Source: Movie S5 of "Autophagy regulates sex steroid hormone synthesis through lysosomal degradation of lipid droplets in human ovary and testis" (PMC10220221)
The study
The authors ask whether autophagy has a role in sex steroid hormone production in human ovary and testis, using patient tissue and granulosa cells. They also compare luteinized granulosa cells from IVF patients with normal and with defective ovarian luteal function.

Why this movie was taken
It is one of a set of live confocal movies following lipid in these cells. The cells are primary human luteinized granulosa cells, captioned as from patients with normal luteal function, treated with the gonadotropin hCG (10 IU/ml) plus chloroquine (60 µM), an inhibitor of lysosomal breakdown. Movie S6 has the same caption, so the patient group of one of the two may be mislabelled. Green: BODIPY, a lipid dye. Red: LysoTracker, marking lysosomes. Blue: nuclei (Hoechst 33342 in the methods; the figure legend says DAPI). Single panel; 28 frames, printed clock from 0 to 27 min, so about 1 min apart if evenly spaced. Scale bar 25 µm.

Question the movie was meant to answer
How do the amount and position of the lipid signal, relative to the lysosome signal, behave over time in these treated cells?

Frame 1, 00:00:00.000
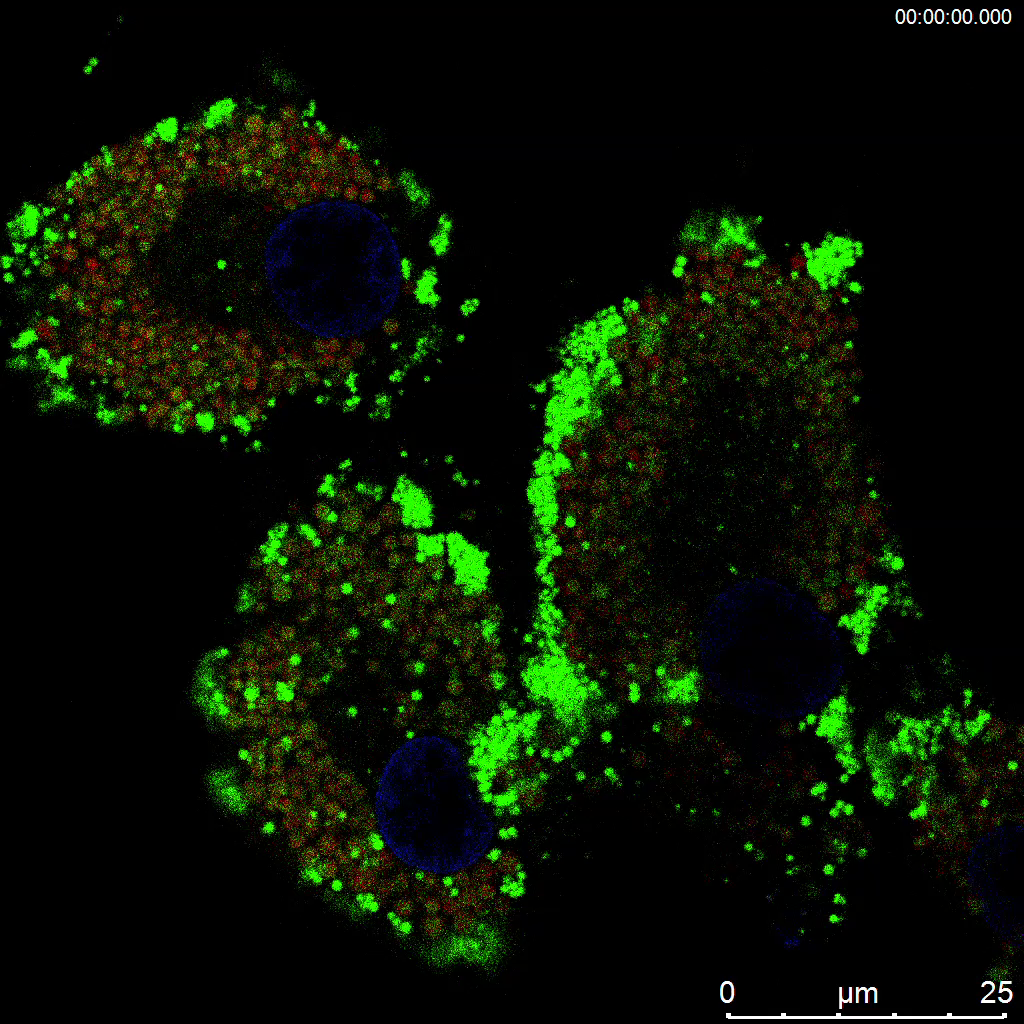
These luteinized granulosa cells make progesterone from cholesterol, which they keep as esters in lipid droplets. hCG acts through the LH receptor and cAMP to raise demand for that cholesterol. It can be freed by cytosolic lipases or by lipophagy, in which autophagosomes deliver droplet lipid to acid lipase in lysosomes, and mitochondria then start converting it to steroid. Chloroquine gathers in lysosomes and hinders their fusion with autophagosomes; whether it also raises their pH is disputed [PMC9701069]. The experiment asks where lipid goes when demand is high but lysosomal breakdown is blocked.

At the start the cells hold two lipid pools. Bright BODIPY droplets crowd the cell margins, most densely along the edge of the large cell and where it meets its neighbour, largely apart from lysosomes. Inside, the cytoplasm is packed with round vesicles just over 1 µm across, many carrying both weak LysoTracker and weak BODIPY. In other cells chloroquine dilates lysosomes and leaves lipid bodies [PMC3125200], and LysoTracker puncta in the untreated companion movie are about half as wide, so these are probably chloroquine-swollen lysosomes. Their BODIPY may be undegraded lipid, dye in their membranes or channel bleed-through. Their dimness says little about acidity, because the nuclei are just as faint and the dyes may still be loading. A zone beside the off-centre nucleus excludes both organelles and probably houses ER, Golgi or mitochondria. The nuclei look smooth in outline, with no sign of death. One frame cannot show whether lipid is moving between pools.

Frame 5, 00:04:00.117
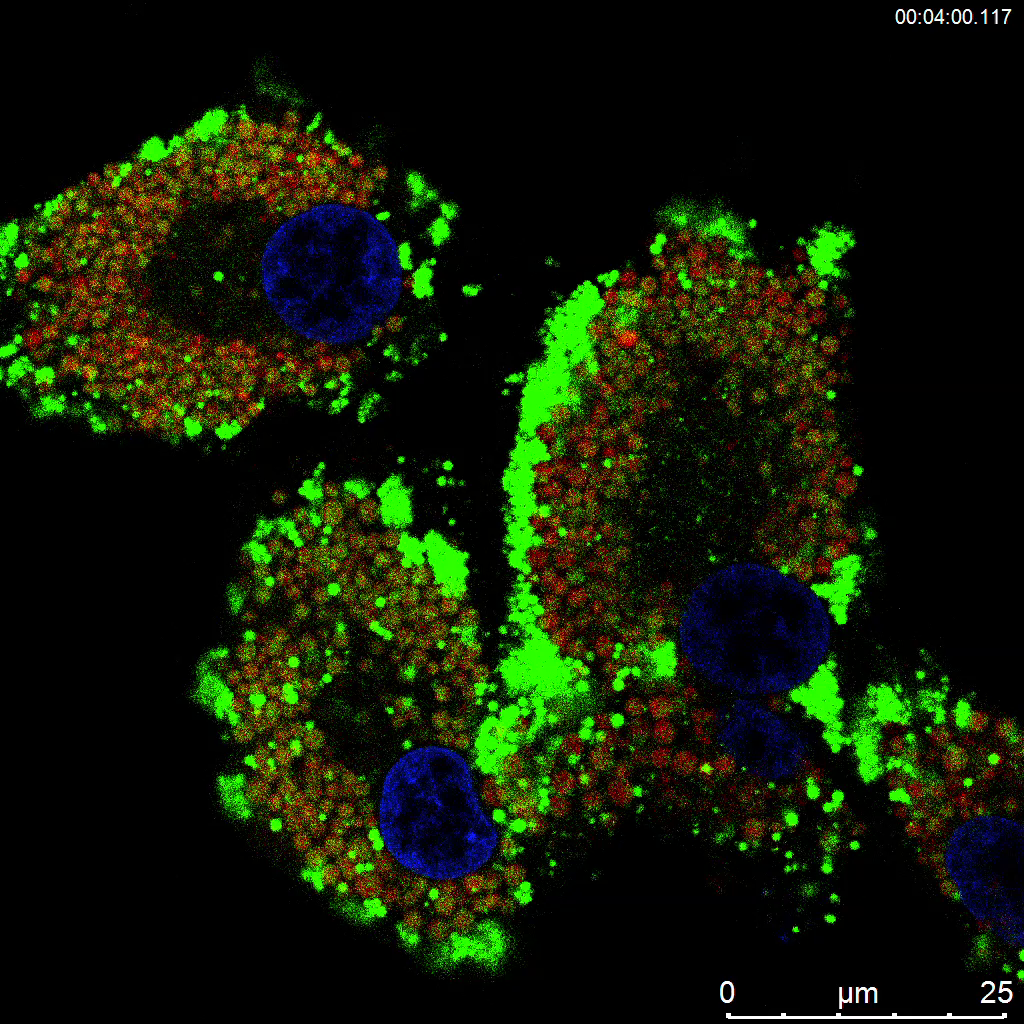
The large cell is already on the move: its droplet-lined margin, tip and nucleus all shift about 2 µm toward the opposing cells, while the nuclei of those cells move only about 0.5 µm, so this is not stage drift. Its internal lipid layout holds: BODIPY-bright droplets stay massed at the margin and travel with it, and the swollen vesicles keep filling the cytoplasm around the cleared zone, with no visible stream of droplets moving inward.

LysoTracker, BODIPY and nuclear signal strengthen in every cell. Hoechst rises several-fold while nuclear cross-sections stay the same size, so the dyes are probably still loading, and the brighter signals cannot be read as new lipid storage or renewed acidification. Only the region below the large cell's nucleus gains more than the rest: a second nucleus and a field of coarse vesicles emerge there, behind a line of droplets like those at other cell margins. That region is rising into the plane, and it probably belongs to a partly underlying neighbour, though a binucleate cell is possible.

One vesicle near the large cell's droplet-rich edge becomes distinctly richer in LysoTracker than its neighbours, beside a hazy BODIPY patch. It may have kept more of its acidity, or simply come into focus; nothing shows it taking up lipid.

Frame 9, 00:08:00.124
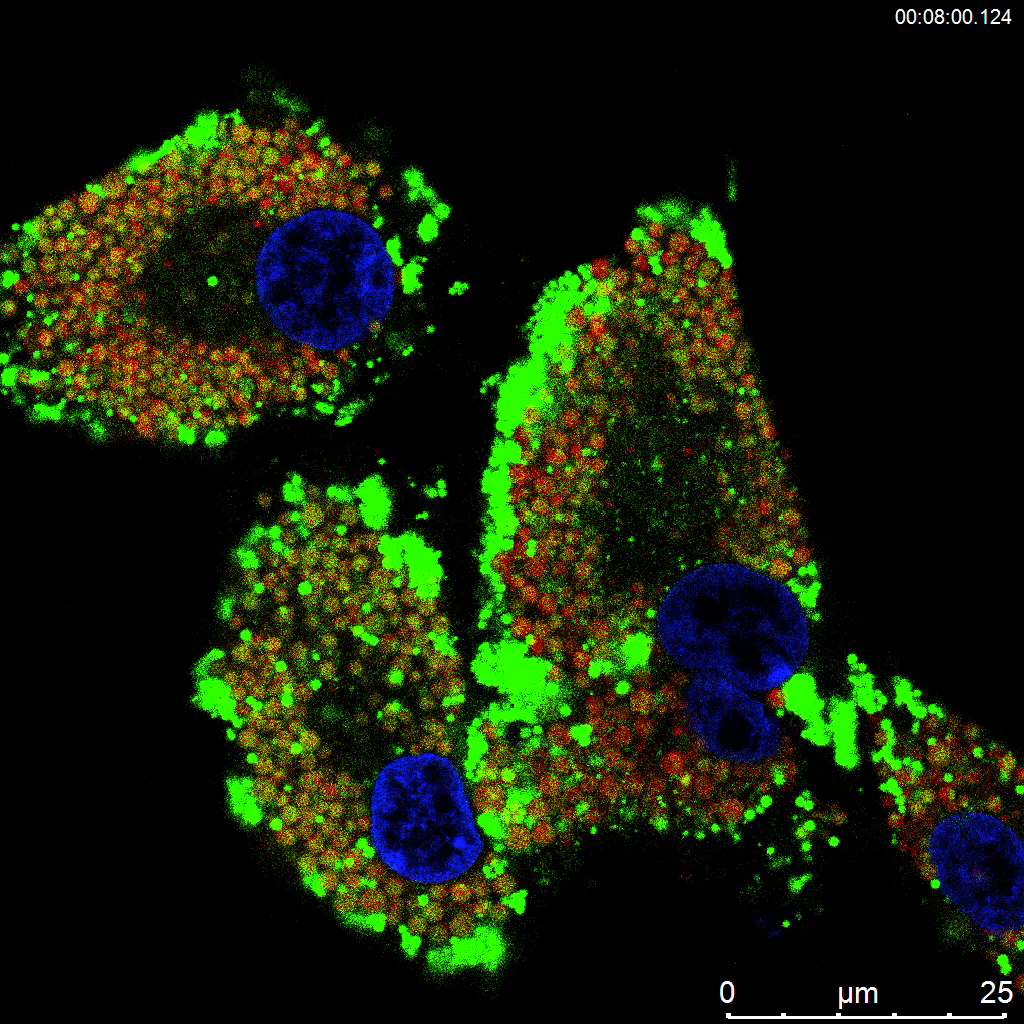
The large cell lets go of its substrate at one free corner and pulls that side inward. Until 6 minutes the corner holds out a BODIPY-bright droplet cluster; by 7 minutes it has collapsed about 8 µm toward the cell's tip, leaving a straight, taut edge and a faint strand beyond the tip, perhaps a retraction fibre. Neighbouring cells keep their shapes, so focal drift does not explain this. Such a quick snap, with little further retraction at that edge afterwards, suggests cortical actomyosin tension overcoming a weak adhesion. The opposite, droplet-lined margin keeps advancing by about 2 µm, as it did before, so the corner may have been the trailing attachment of a cell already moving. hCG acting through cAMP could loosen adhesion, but light or drug stress could also cause it.

The vesicles repack along the new edge and the cleared zone narrows, so this lipid changes position because the cell changes shape, not because lysosomes take it up. The LysoTracker-rich vesicle stays beside its BODIPY patch, still brighter than its neighbours at 8 minutes, with no engulfment visible. All the dyes brighten further, probably through continued loading, so colocalization still cannot be read as lipid transfer.

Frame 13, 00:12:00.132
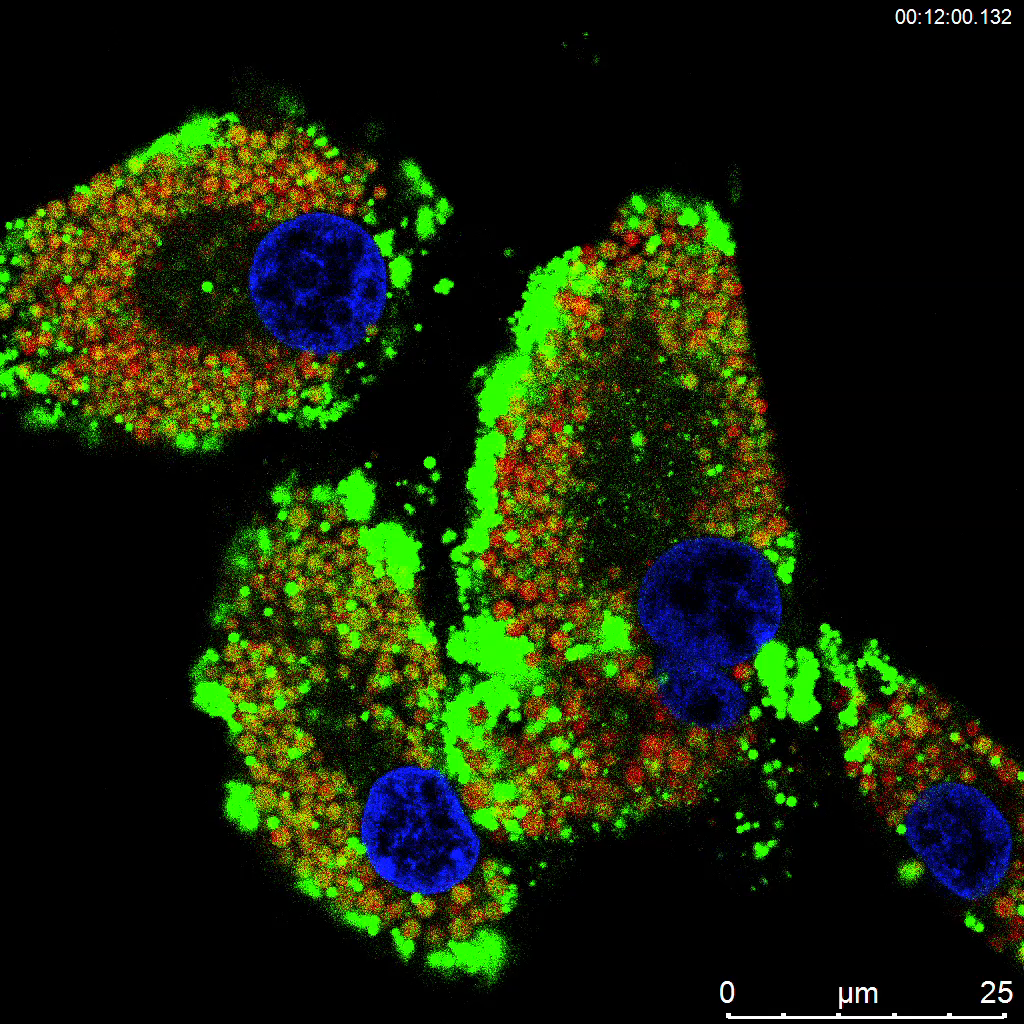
The large cell keeps shifting as a body, along with its neighbour on the nuclear side, toward the cell across the narrow gap. Its nucleus moves about 3.5 µm, more than half of it in the last two minutes, while its tip moves less than half as far and the nuclei on the far side of the gap only about 1 µm or less, so stage drift cannot explain it all. The nucleus also gains about 2 µm on the tip, so the cell is now shortening as well as advancing. Probably contractile tension left after the corner let go is pulling on the remaining adhesions and cell contacts. The droplets trailing beyond the base lie in a thin, faintly labelled sheet of cytoplasm that still joins it.

BODIPY-bright droplets spread into a broader mass where the cells meet, most likely crowded together by the narrowing gap or brought into focus, rather than newly made. In the cleared zone one droplet brightens and looks larger, free of LysoTracker; focus, dye loading or droplet growth could each do this. The vesicles keep their size and mixed signals, and LysoTracker-rich ones still sit beside droplet clusters without visibly engulfing them.

The lower nucleus travels with the large one, but it lies among its own coarse vesicles, with a small cleared zone of its own, behind a partial seam of droplets. It more likely belongs to a second cell pulled along by contact, though a binucleate cell could look the same.

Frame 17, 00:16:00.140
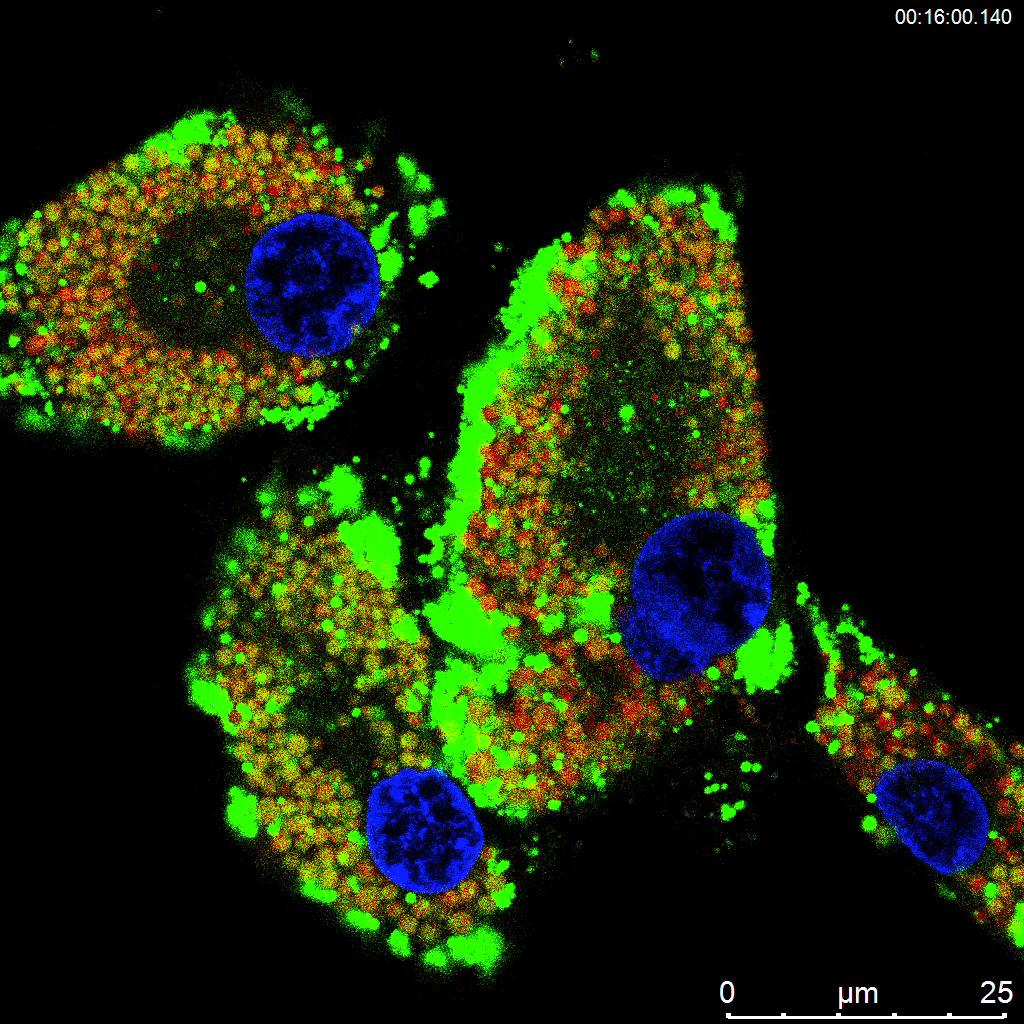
The large cell keeps shortening, its nucleus moving about 2–3 µm toward a tip that nearly holds its place. The vesicle-filled base behind the droplet seam is drawn in with it: its margin below the nuclei sweeps up by several micrometres, and the nearby droplet clusters close into one compact mass. The neighbour on the nuclear side follows, its nucleus moving about 3 µm, so probably the cells are mechanically coupled. The droplets trailing beyond the base follow too, still in their thin, tethered sheet of cytoplasm.

The smaller nuclear body tucks against the larger one, and the notch between them progressively shallows as the Hoechst signal grows stronger where they meet. This fits two nuclei squeezed into overlap, either in neighbouring cells pressed together or in one shortening cell; a deformable lobe is also possible, and one optical plane cannot show fusion.

The swollen vesicles keep their size and mixed LysoTracker and BODIPY signals. BODIPY-bright droplets stay at the margins and contacts, packing into denser bands, with no engulfment or inward stream. Contraction is still redistributing lipid; transfer into lysosomes remains undemonstrated.

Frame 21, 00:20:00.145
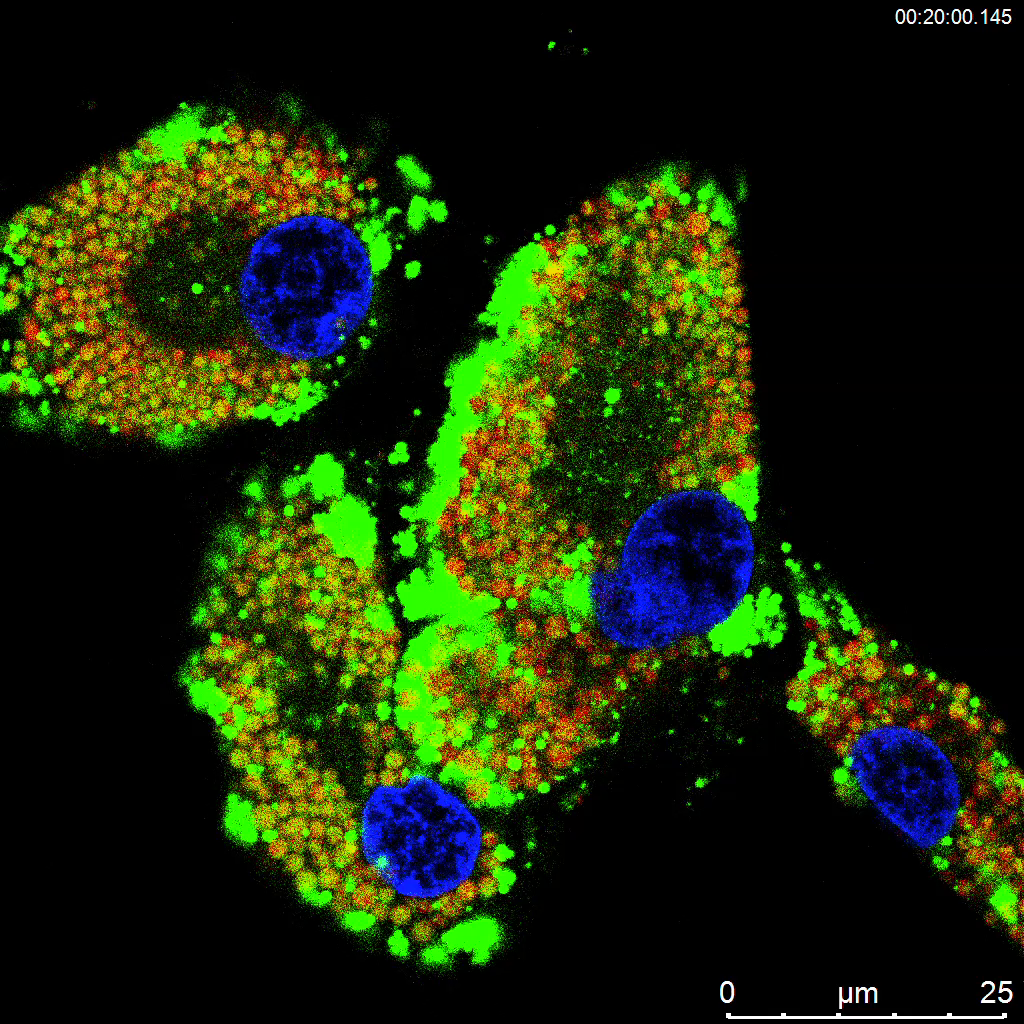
The large cell pauses its shortening and moves as a unit. Its nucleus and droplet-lined margin shift about 2–3 µm toward the opposing cells, its tip advances too, and the nucleus-to-tip distance barely changes. The neighbour across the gap yields: its facing edge retreats about as far while its outer edge and nucleus hardly move, so its cytoplasm narrows. It is probably being pushed through their contact, though its own contraction could do the same. The cell on the nuclear side follows by 3–4 µm, strengthening the case for coupling.

From about 19 minutes a structure strong in both LysoTracker and BODIPY appears where a LysoTracker-rich vesicle had long sat between the marginal droplets and a BODIPY patch. Over 17–20 minutes the BODIPY signal at this LysoTracker peak roughly doubles. This is the movie's best candidate so far for lipid meeting a lysosome: the vesicle may have merged with a droplet, or a lipid-laden lysosome may have risen into the plane, or a droplet may have slid over it. The vesicles cannot be followed one by one through the change, so uptake is not shown.

The two nuclear bodies separate again at the notch, and Hoechst is stronger where they meet, which favours two overlapping nuclei over fusion. The trailing droplets thin out, and the cluster below the nucleus loosens. More droplets lie among the vesicles of the base; crowding or focus suffices.

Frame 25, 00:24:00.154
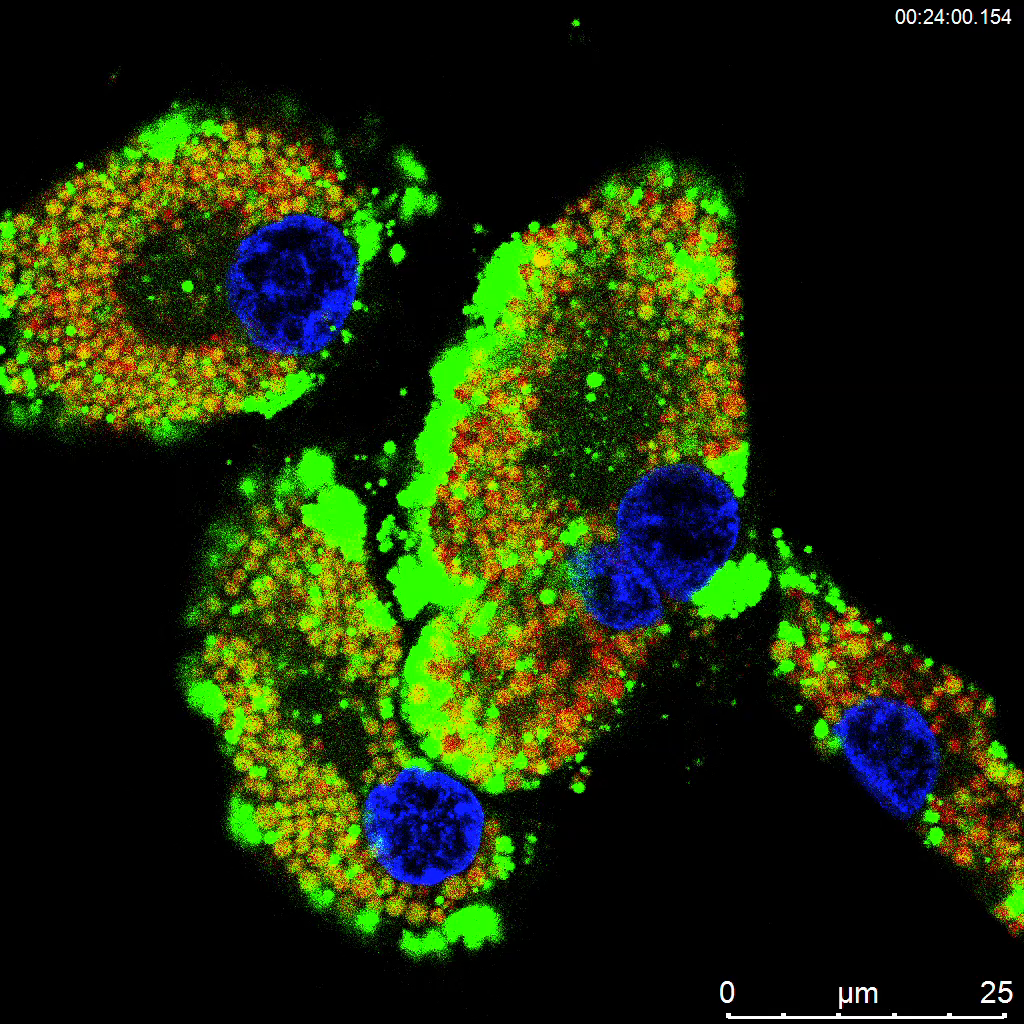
The large cell resumes shortening, so the pause was not the end of contraction. Its main nucleus moves about 3 µm toward a tip that barely advances. The vesicle-filled base rounds into a smooth lobe with its own droplet lining, and a thin cleft now separates it from the neighbour across the gap. That outline makes the base look even more like a separate, rounding cell lodged against the large one. Uneven cortical tension is the likely cause. The cell on the nuclear side again moves about as far as the main nucleus, and the droplet cluster between them compacts.

The two nuclear bodies now show separate rounded outlines and their own chromatin texture. That argues against fusion and favours two nuclei, although a lobe joined outside this plane remains possible.

Droplets still line the margins. A BODIPY-bright patch strengthens among the vesicles near the tip, probably droplets entering focus. The doubly bright structure beside the marginal droplets changes from an irregular streak to a compact round body about 1.5 µm across, holding strong LysoTracker and BODIPY together. A rounded, lipid-laden lysosome would look like this, and so would a droplet overlying a lysosome; its formation beside existing droplets fits merging, but no engulfment is resolved.

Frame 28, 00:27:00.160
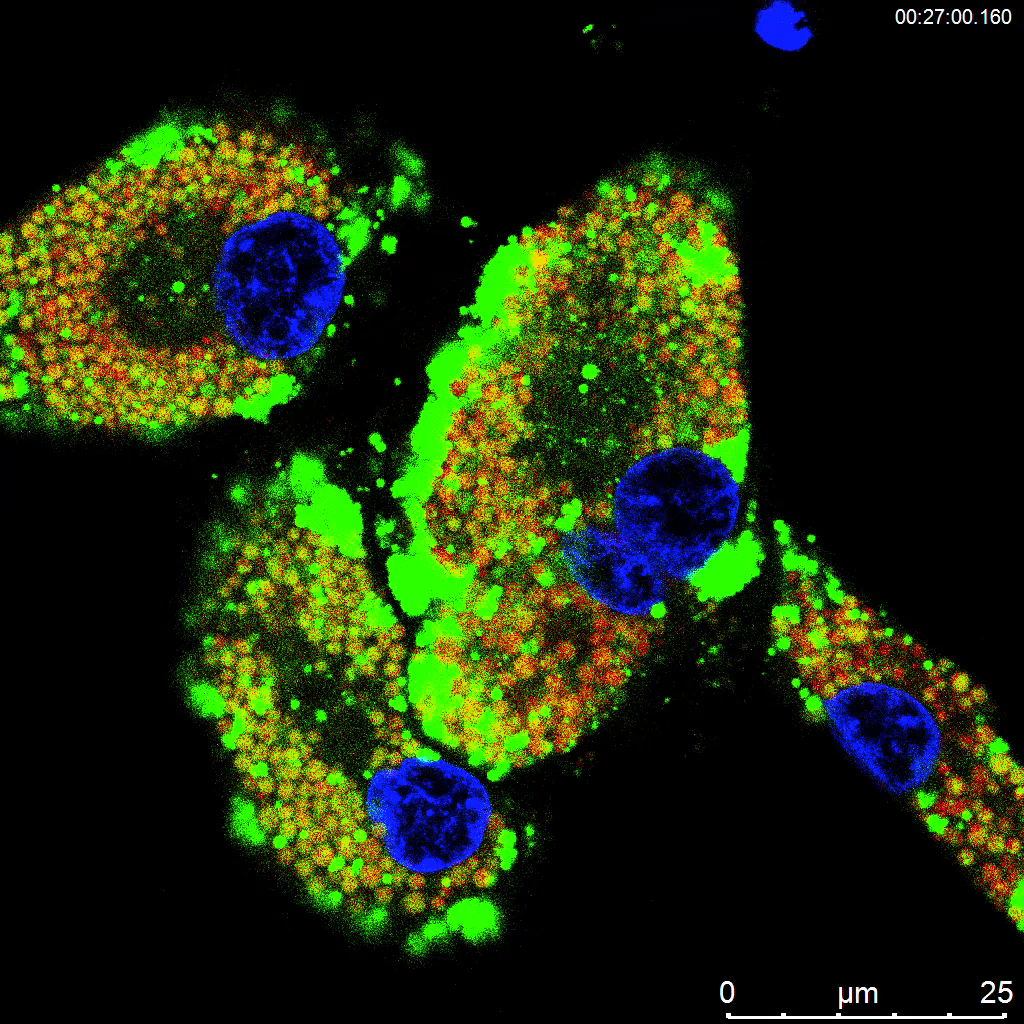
The large cell's contraction slows but does not stop: its main nucleus advances only about 1.5 µm while the tip barely moves, and its droplet-lined margin almost stops. The rounded base behind it keeps drawing in. The cell on the nuclear side still follows, by about 2 µm. The two nuclear bodies part cleanly at 25 minutes, then overlap again, so their contact is reversible; this again favours two nuclei pressed together over fusion.

A compact, uniformly Hoechst-bright body about 5 µm across enters the field by 26 minutes, without visible BODIPY or LysoTracker signal. It is probably a floating pyknotic nucleus or a leukocyte carried over from the follicular aspirate; the resident nuclei keep their chromatin texture, and similar bodies occur in the untreated companion movies, so it need not reflect the drugs.

BODIPY-bright droplets still line the margins, and swollen vesicles keep their mixed signals. LysoTracker in them slips a little further while their BODIPY holds, so they look richer in lipid without clearly gaining any; bleaching or lost acidity could cause this. The doubly bright body persists, still round and strong in both dyes, so it is not a brief overlap of passing objects. Persistent lipid is compatible with blocked lysosomal breakdown, but saturated droplets, shifting focus and the lack of an hCG-only comparison leave lipophagic flux untested.

